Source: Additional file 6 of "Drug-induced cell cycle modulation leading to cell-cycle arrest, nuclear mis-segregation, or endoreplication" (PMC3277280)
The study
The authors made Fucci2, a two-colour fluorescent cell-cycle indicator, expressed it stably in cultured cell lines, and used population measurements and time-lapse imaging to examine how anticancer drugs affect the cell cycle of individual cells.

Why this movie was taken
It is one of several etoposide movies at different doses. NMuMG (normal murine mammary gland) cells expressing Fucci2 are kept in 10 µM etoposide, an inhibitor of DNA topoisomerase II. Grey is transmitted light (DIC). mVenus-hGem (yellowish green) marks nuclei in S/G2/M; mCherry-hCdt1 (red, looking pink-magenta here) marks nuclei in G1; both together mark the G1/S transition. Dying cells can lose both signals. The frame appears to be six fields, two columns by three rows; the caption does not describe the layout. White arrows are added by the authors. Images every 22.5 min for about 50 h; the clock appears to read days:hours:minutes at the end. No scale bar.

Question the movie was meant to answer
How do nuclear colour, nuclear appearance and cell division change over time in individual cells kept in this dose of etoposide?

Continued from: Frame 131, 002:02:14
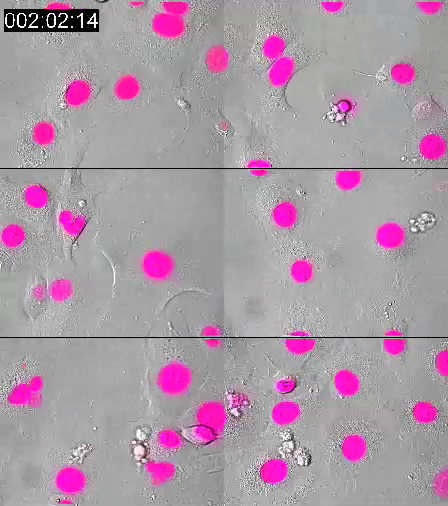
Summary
Fucci2 reports two ubiquitin ligases: from other work, SCF-Skp2 removes the hCdt1 probe in S/G2, and APC/C-Cdh1 removes the hGem probe from late mitosis through G1. At 00:00 these epithelial cells cycle out of step. Cells already in mitosis divide by about 03:00, and some G1 cells still enter S phase. From before 09:29, flat hGem-positive cells lose hGem without rounding, often pass through an almost unlabelled stage, then build up hCdt1 in one nucleus. Persistent breaks probably act through p21 and APC/C-Cdh1, as shown for damaged G2 cells elsewhere (PMC12316910, PMC5418196). Most cells switch by 001:00:45, the last one followed by 001:12:39. About eight cells enter mitosis between 07:13 and 23:59; those followed give lobed nuclei, pale nuclei or unequal daughters. Afterwards the G1-like state persists without division to 002:02:14, while survivors crawl, contract and respread. Apoptosis, seen by 21:19 and more often after 001:14:00, falls largely on products of those late mitoses.

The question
The movie answers this clearly for the main fate, and partly for the others. In 10 µM etoposide, most hGem-positive nuclei become hCdt1-positive without division: 00:00 shows mixed phases, 21:19 the switch in progress, and 001:09:10 almost uniform hCdt1. Nuclei become large and mostly single; those that are lobed or fragmented follow late mitoses where they can be traced. In the authors' untreated companion movie, cells divide until confluent, turn uniformly hCdt1-positive only once crowded, and keep small nuclei; in 1 µM etoposide most enter mitosis and mis-segregate. So the early G1-like arrest in this sparse culture is a drug effect, and skipping mitosis belongs to the higher dose. Migration, field borders and 22.5 min sampling limit lineage tracing and exact counts, and the probes do not measure DNA content.

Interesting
1. The median hCdt1-positive nuclear area rises about fourfold between 03:02 and 002:02:14, with no such rise in the untreated movie. This could mean growth without division, possibly towards senescence, or DNA left at 4C or more. Enlargement is clear, though bright signal may exaggerate it; its cause is not. DNA staining, p21 and senescence-associated β-galactosidase would test it.

2. Two of the first cells to skip mitosis, arrowed at 09:29, later regained hGem for hours without clearing hCdt1, then lost it again. Several first-cycle cells likewise gained hGem and then returned to hCdt1. These may be aborted S phases, re-replication in the first case, or unbalanced degradation of the probes. I am confident of the signals, unsure of the mechanism. EdU pulses with a live Cdk2 reporter would separate these.

3. Of nine labelled cells seen dying, six trace back, some only probably, to late mitoses; one was hCdt1-positive throughout its traced history and two could not be traced. No cell followed through mitosis skipping was seen to die. Leaving G2 undivided may therefore protect cells. Numbers are small, and some post-mitotic cells with lobed nuclei survive. Blocking p21, or forcing mitotic entry with a Wee1 inhibitor, with a caspase reporter, would test it.

